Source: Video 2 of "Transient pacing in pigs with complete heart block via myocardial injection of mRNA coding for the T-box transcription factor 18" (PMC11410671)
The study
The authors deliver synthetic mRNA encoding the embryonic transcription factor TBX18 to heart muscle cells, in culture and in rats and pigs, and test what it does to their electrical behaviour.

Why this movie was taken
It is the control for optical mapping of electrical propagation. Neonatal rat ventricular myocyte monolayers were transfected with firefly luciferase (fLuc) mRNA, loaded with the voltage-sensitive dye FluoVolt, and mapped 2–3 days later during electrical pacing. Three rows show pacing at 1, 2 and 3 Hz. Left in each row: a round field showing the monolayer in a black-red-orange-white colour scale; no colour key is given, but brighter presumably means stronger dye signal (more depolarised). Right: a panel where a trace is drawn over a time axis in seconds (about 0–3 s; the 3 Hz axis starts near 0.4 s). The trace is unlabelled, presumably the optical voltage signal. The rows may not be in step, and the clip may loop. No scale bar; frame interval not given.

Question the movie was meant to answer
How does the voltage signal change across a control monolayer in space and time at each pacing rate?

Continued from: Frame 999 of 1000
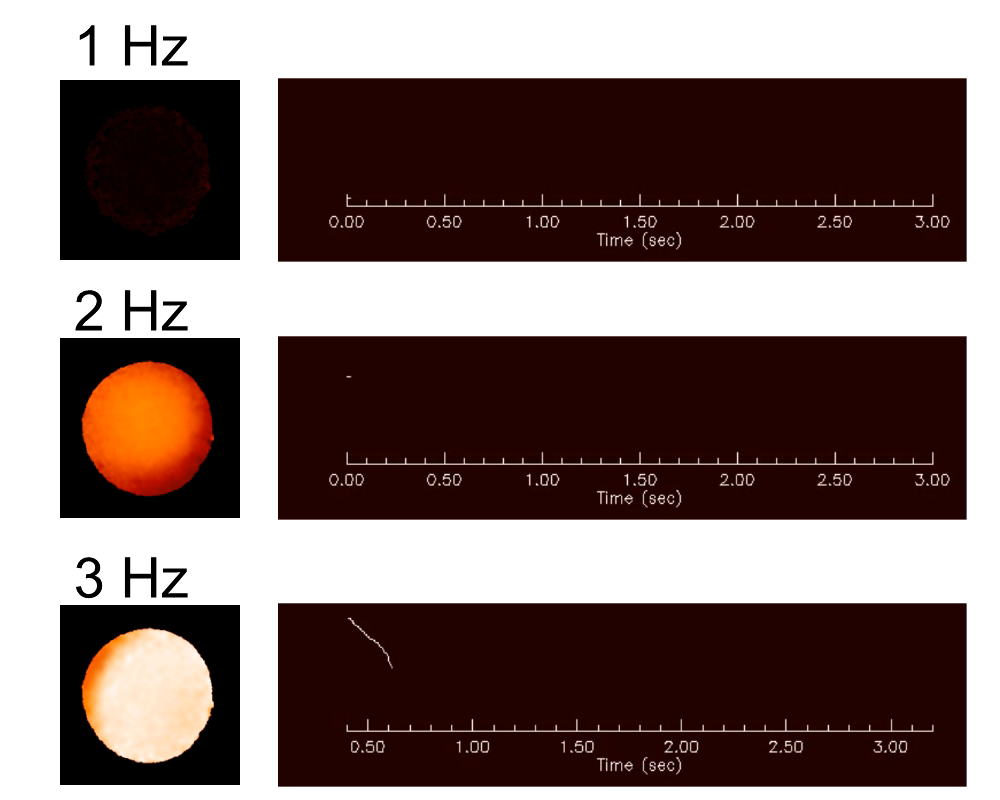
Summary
Ventricular myocytes form an excitable sheet: sodium current fires each cell, gap junctions pass current to its neighbours, calcium current holds the plateau and potassium currents end it. These currents are known from other work; FluoVolt reports only the resulting voltage signal.

In this luciferase control, every paced beat seen started at the same margin and swept across as one continuous front, in about 33 ms at 1 Hz, 38 ms at 2 Hz and 49 ms at 3 Hz. The 1 Hz sheet fired at about 0.15, 1.15 and 2.15 s, resting quietly for about 0.7 s between beats. The 2 Hz sheet fired every 0.50 s from about 0.29 s, and the 3 Hz sheet every 0.33 s from about 0.71 s on its axis. Central signals lasted about 250, 345 and 270 ms respectively. Recovery began at the paced margin and rim and ended near the centre. At 3 Hz the trace reached its floor only about 30 ms before the next upstroke, yet the cells still fired and conducted. Their action potentials alternated slightly, long then short, by about 10 ms.

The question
At each rate, a depolarising wave crosses from one margin, the sheet holds a declining plateau, and repolarisation closes in on the centre. At 3 Hz, compared with 2 Hz, rest is shorter, the action potential is shorter and the front is about a quarter slower; capture stays one-to-one, without visible block or spontaneous beats.

The movie answers this clearly for pattern and timing. Frames 97, 259, 385 and 763 show fronts; 471 and 861 show centre-last recovery; 661 and 711 show 3 Hz conduction after short rest. It answers only partly for amounts: without a scale bar, absolute conduction velocity is unavailable; the colour scale is uncalibrated; and late maps outlast their restarted traces. By itself it cannot show TBX18's effect. In the matching TBX18 recording, at the same display size, fronts take about 70, 80 and 100 ms to cross, roughly twice as long, but the recordings show too few sheets for a firm comparison.

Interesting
Central cells recover last at all three rates, over about 80-110 ms, longer than a wave takes to cross. Central signals outlast those near the rim by roughly 50-90 ms. This probably reflects longer central action potentials, perhaps from density, coupling or edge effects. The TBX18 sheet at 1 Hz also has its longest signals away from the rim, so the culture dish or optics may contribute. Confidence in the pattern is high, in its cause low. Pace from the opposite margin and the centre, block contraction, and stain for connexin 43 and ion channels.

Action potentials shorten from 2 to 3 Hz, but the 1 Hz beat is also short, its trace is noisier and its rim signal sharper. A different sheet or recording condition seems likelier than true non-monotonic rate dependence. Confidence is moderate. Step one sheet through all three rates in random order.

The 3 Hz front stays continuous but slows, and central action potentials alternate over all eight complete beats, while 2 Hz beats only shorten gradually. Incomplete recovery of sodium, calcium or potassium currents, or of calcium release, could explain both signs. Confidence in the slowing and alternation is fairly high, in their cause low. Pace faster to see whether alternans grows, map calcium together with voltage, and test partial sodium-channel or gap-junction block.

